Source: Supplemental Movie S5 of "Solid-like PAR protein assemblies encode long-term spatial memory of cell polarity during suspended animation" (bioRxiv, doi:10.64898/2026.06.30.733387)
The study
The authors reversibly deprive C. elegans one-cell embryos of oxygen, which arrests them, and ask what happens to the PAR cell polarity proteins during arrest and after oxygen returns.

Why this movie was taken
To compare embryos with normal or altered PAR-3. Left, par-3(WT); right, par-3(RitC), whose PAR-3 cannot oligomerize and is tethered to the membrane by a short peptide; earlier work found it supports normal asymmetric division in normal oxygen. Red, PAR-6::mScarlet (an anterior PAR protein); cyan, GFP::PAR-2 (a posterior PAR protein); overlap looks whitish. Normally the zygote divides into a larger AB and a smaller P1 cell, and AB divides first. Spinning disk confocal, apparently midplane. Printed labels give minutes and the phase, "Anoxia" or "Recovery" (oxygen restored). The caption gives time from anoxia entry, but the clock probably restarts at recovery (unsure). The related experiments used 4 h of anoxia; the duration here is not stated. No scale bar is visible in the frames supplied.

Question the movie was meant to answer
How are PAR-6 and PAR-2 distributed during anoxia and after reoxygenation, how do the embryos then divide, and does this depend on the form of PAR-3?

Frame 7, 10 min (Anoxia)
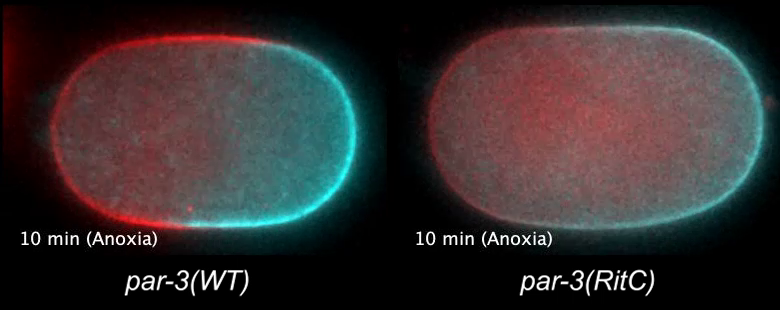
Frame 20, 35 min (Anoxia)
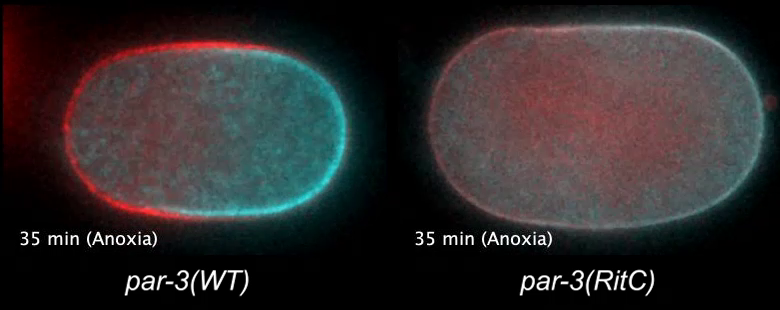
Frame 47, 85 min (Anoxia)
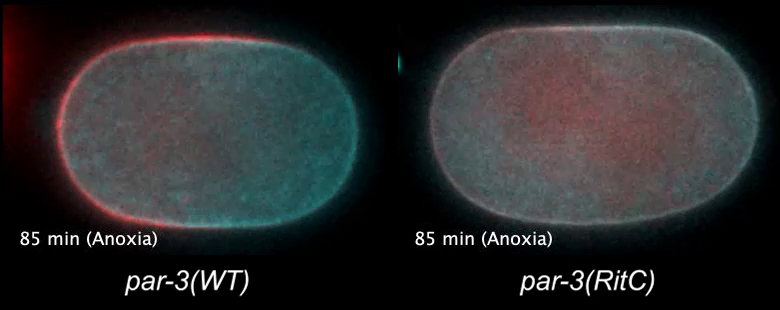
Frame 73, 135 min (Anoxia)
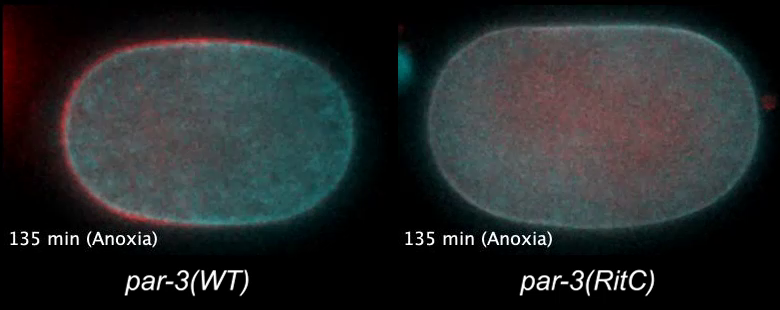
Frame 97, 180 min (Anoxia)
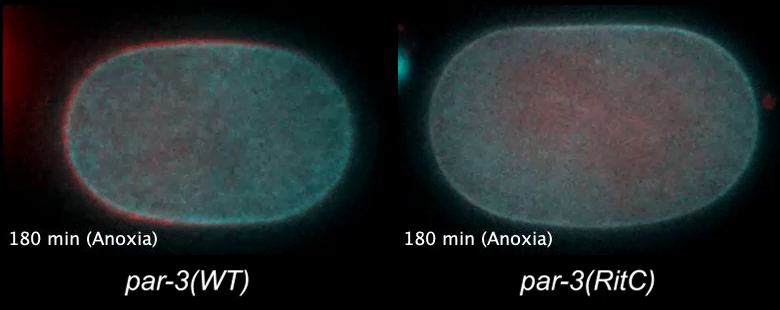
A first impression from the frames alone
PAR-2 becomes uniform but weak on the membrane, which loss of aPKC exclusion alone does not predict. Seen: the WT PAR-2 cap first brightens and thickens (0 to 10-20 min anoxia), then falls to a faint rim around the whole embryo. RitC likewise ends with only a faint rim. After oxygen returns, PAR-2 stays almost entirely cytoplasmic until about 18 min. Established: when aPKC activity is removed in oxygen, PAR-2 usually loads strongly over the whole cortex. Inference: anoxia acts in two steps. Early loss of aPKC removal lets PAR-2 accumulate. A slower change then lowers its membrane affinity everywhere, for example through phosphoinositide loss, cytosolic acidification, or loss of PAR-2 dimerization or self-recruitment. The notes explain the mixing but not the weak binding.

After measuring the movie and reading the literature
Oxygen loss weakens PAR-2 on the membrane
In the three oxygen-starved worm zygotes measured, the polarity protein PAR-2 spread around the cell and also thinned on the membrane, and in the two followed after oxygen returned it stayed in the cytoplasm for about 18-20 minutes before reloading.

What could not be tested comes first: no lipid or pH sensor, no aPKC-insensitive PAR-2 and no autofluorescence correction is available, so the cause is open. The counts are small: three embryos in anoxia, two in recovery.

PAR-2 normally coats the rear membrane of the worm zygote and is kept off the front by the kinase PKC-3. The first reader noticed that in anoxia it spreads but ends up faint.

The pixels bear this out. In the wild-type S5 embryo the rear signal falls from 132 to 31 while the front rises from 0 to 36. Summed membrane PAR-2 falls to 0.47 of its peak in wild type and 0.54 in RitC. In S1 it falls to 0.57 of peak at 182 min, though only 0.73 of its first frame, then to about zero by roughly 480 min. After oxygen returns, both S5 embryos lack a measurable rim until 18-20 min; the wild-type cap then rebuilds and RitC reloads in side bands. The early brightening is small and mixed with a focus shift, and the join between phases hides a gap and a brightness jump.

A weak rim is less surprising than claimed. Evenly spread PAR-2 in oxygen already has about half the membrane-to-cytoplasm ratio of a cap. That alone predicts a total that is roughly unchanged, or raised in my pool calculation, not halved. I infer a reversible fall in binding on top of spreading, at 75%. Bleaching contributes: S5 cytoplasm does not rise as predicted and S1 cytoplasm falls in the first hour. It does not explain the S1 late loss, which speeds up when imaging becomes sparser. That late loss is not specific, because PAR-6 fades too. Two published panels go the other way: PAR-2 keeps a rim at 4 h in Fig 1I and at 2 h in Fig 1J.

The leading cause by analogy is loss of charged membrane lipids. Hypoxia does this in fly cells and releases Lgl, and PAR-2 also binds through charge. Acidification and lost dimerization remain open.

The paper partly has this. Fig 1F and Fig 5A show PAR-2 faint or cytoplasmic, but the plots use a normalized asymmetry index and the text reports disappearance only for PAR-1 and LGL-1. It is a new case of a known kind. What is left as new is the time course of amount, and the possibility that the rear domain is reloaded from the cytoplasm rather than cleared from the front.

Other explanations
Spreading plus known cooperativity: uniform PAR-2 in oxygen already has about half the M:C of a cap, so the first reader's 'loads strongly' premise is overstated. Real contributor; enough alone up to 180 min about 20%, but it does not explain the later S1 loss.
Bleaching/focus: real in part (frame 25 step; missing cytoplasmic rise); sufficient alone about 10%.
Acquisition change: explains the frame 97-99 brightness jump, not the trend within anoxia.
Residual or returning PKC-3: could hold PAR-2 off early in recovery, but the posterior also lacks it and S1 loses the rim in unbroken anoxia. About 15% for part of the lag.
Lost dimerization or acidification: not separable from lipid loss here.
Metabolic or cell-cycle lag sets the reload time: plausible; the paper reports a distinct lag before reanimation.

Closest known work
Nearest: PMC9242647 (opened, passages): hypoxia in Drosophila reversibly depletes membrane PI4P and PIP2 within about 60 min and Lgl leaves the membrane; aPKC and Dlg reported earlier by the same group. Same: reversible detachment of a charge-bound polarity protein. Differs: organism, proteins, faster, lipids measured.
PMC11294563 (opened, passages): PAR-2 binding is electrostatic and cooperative (alpha about 2); uniform PAR-2 has about half the M:C. No anoxia.
PMC9391946 (opened): PKC-3(AS) inhibition puts GFP::PAR-2 on the anterior membrane within 1 min, in oxygen.
PMC1343549 and PMC10427605 (title/abstract only): anoxic arrest of C. elegans nuclei; acidification in dormant copepod embryos.
Left as new: the time course of PAR-2 amount in C. elegans anoxia and its delayed reload, from 3 embryos.

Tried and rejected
The first S1 fit failed because halo enlarged the mask; replaced by a model-free peak (top edge slightly cropped). Absolute intensities across frames 97-99 rejected. Early brightening not counted as a separate phase. PAR-2 as the first sign of recovery not claimed: anterior PAR-6 is higher at 2-6 min (52 -> 66). Rising S1 cytoplasm withdrawn as proof of release, since the PAR-6 embryo rises too. A cause shared with PAR-1 and LGL-1 withdrawn: neither was measured.

